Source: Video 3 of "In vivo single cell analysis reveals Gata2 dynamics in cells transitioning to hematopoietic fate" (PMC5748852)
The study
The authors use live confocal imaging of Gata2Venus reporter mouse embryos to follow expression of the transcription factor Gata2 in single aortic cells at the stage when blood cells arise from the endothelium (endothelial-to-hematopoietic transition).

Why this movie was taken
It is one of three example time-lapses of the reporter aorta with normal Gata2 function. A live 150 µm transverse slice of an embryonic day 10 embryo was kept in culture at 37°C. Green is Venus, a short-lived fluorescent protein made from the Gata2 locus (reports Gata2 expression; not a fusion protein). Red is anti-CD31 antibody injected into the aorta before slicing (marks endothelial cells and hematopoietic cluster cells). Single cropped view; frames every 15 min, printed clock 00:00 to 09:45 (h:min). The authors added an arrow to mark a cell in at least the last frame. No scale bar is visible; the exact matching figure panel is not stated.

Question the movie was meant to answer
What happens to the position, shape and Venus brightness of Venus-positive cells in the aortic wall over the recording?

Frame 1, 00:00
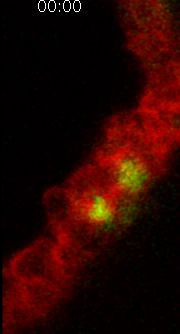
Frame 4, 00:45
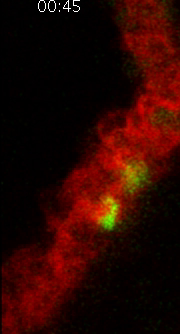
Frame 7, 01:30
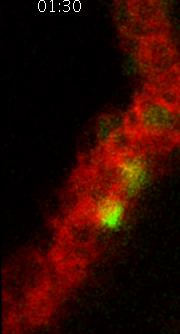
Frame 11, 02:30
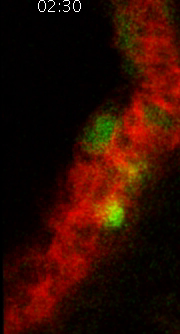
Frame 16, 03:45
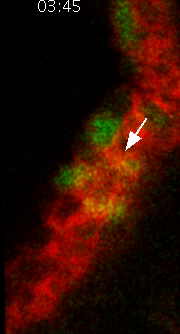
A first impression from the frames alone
The same wall site goes bright, then weak, then very bright: possibly two Gata2 pulses in one cell. Seen: the rounder cell is clearly Venus-positive at 00:00 to 00:15, dims to a weak patch by about 03:15 to 03:30, and Venus reappears on its luminal side by 04:15 and surges by 06:00. A weak deep patch stays beside the new signal, so identity is not proven. Inference: if it is one cell, this is an off-on cycle lasting a few hours with a much larger second rise. If not, a low cell switches on beside a cell that switched off. The notes leave this open, and it decides whether the movie contains a repeated pulse.

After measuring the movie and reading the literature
One cell pulsing twice, or two neighbours? Unresolved
At one spot in the embryonic aorta wall, a Gata2-reporting cell fades over about four hours and a brighter signal then rises roughly one cell width nearer the lumen; the movie cannot show whether this is one cell that moved and switched on again or, somewhat more likely, a second neighbouring cell.

The question is whether one aortic cell fired two Gata2 pulses. The test that would decide it, following a nucleus or membrane through the dim phase in the z-stack, cannot be run here, and my own substitute came out against my first reading. I had argued that the early cell stays visible beside the surging one. In 0 of 8 frames from 04:15 to 06:00 is there a separate peak at the early cell's position, and the glow there is no stronger than haze at the same distance in other directions.

What is seen is this. A deep Venus-positive cell loses about 60% of its signal between 00:00 and 03:45, and a signal nearer the lumen rises from near black to display saturation by about 06:00. The two bright phases are about one cell width apart. The site as a whole never goes dark, although haze contributes. From 06:15 a deep object is again seen at the early cell's coordinates, in 8 of 15 frames against about 8% by chance. So two objects exist late. Which of them is the early cell is not known.

Two neighbours remain the better guess, at about 55%. The deep object comes back in the early cell's place, a CD31-bright band lies between it and the arrowed cell, and the authors' plot of the arrowed cell shows no large early fall. One cell that moves and brightens again has about 33%. The centre of brightness drifts smoothly toward the lumen, and two fixed spots beat one moving spot in only 1 of 12 frames between 02:45 and 05:30. Other cells change near 03:00-03:45, so focus or shape may account for some of the trough.

The paper shows this movie in Fig 2C and plots the arrowed cell. Its main result is already that single cells pulse, mostly every 2-3 h, so a second pulse here would add one example. It does not describe the early deep cell. By eye, most Fig 2C panels run in reverse order to the movie, while the plot follows the movie; this was not measured.

The count is 1 site in 1 movie. Videos 1 and 2 were viewed but not measured, and no mutant movie was available. Nothing about cause or communication between cells was tested. The result is an ambiguous example of behaviour already in print.

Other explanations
One cell that moves toward the lumen and brightens again: about 33%. For: linked local maxima 132, 127, 124, 121, 111, 102 px in x over frames 13-25, smooth blob centre, nothing separate left behind in frames 18-25. Against: a deep object is back at the early position from frame 26, which then needs another cell to become visible there; Fig 2Ci lacks an early fall.
Focus, projection or shape change as the main cause of the trough: about 10%, likely a contributor. For: other cells shift near 03:00-03:45; at 06:15-06:30 luminal signal falls as deep signal jumps in one frame, at the time of a sharp dip in Fig 2Ci. Against: the deep decline lasts over 3 h and mean red is steady or rising.
Division: about 2%. Fig S4 shows what division looks like in this reporter (two equal daughters); not seen here. The paper reports 0% of HECs and 0.3% of bulging cells dividing.
Bleaching: rejected; neighbours brighten meanwhile.

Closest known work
Nearest: PMC5748852 (source, opened): same movie and arrowed cell, and pulsing Gata2 in single cells. Left over: only a note that the early deep cell at this site is not described and that identity across the dim phase is unresolved. PMC8505554 (opened): meeting abstract restating the pulses. PMC4519987 (opened by keyword only): static GATA2 in clusters compared with adjacent endothelium. PMC8833884 and PMC5860872: search results only, not opened. Seven searches gave no report of a fading deep cell paired with a surging luminal one; absence from these searches is weak evidence.

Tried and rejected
My first claim that the deep patch stays visible throughout the surge: withdrawn, 0 of 8 frames 18-25. Free two-Gaussian fits as proof of two cells: not specific. One moving blob against two fixed centres: mostly favours one blob before frame 24. Deep-luminal correlation: no relation, but low power. Drift, repeated frames, bleaching: rejected. Numerical matching of Fig 2C panels to frames: not possible, figures are not readable by script.

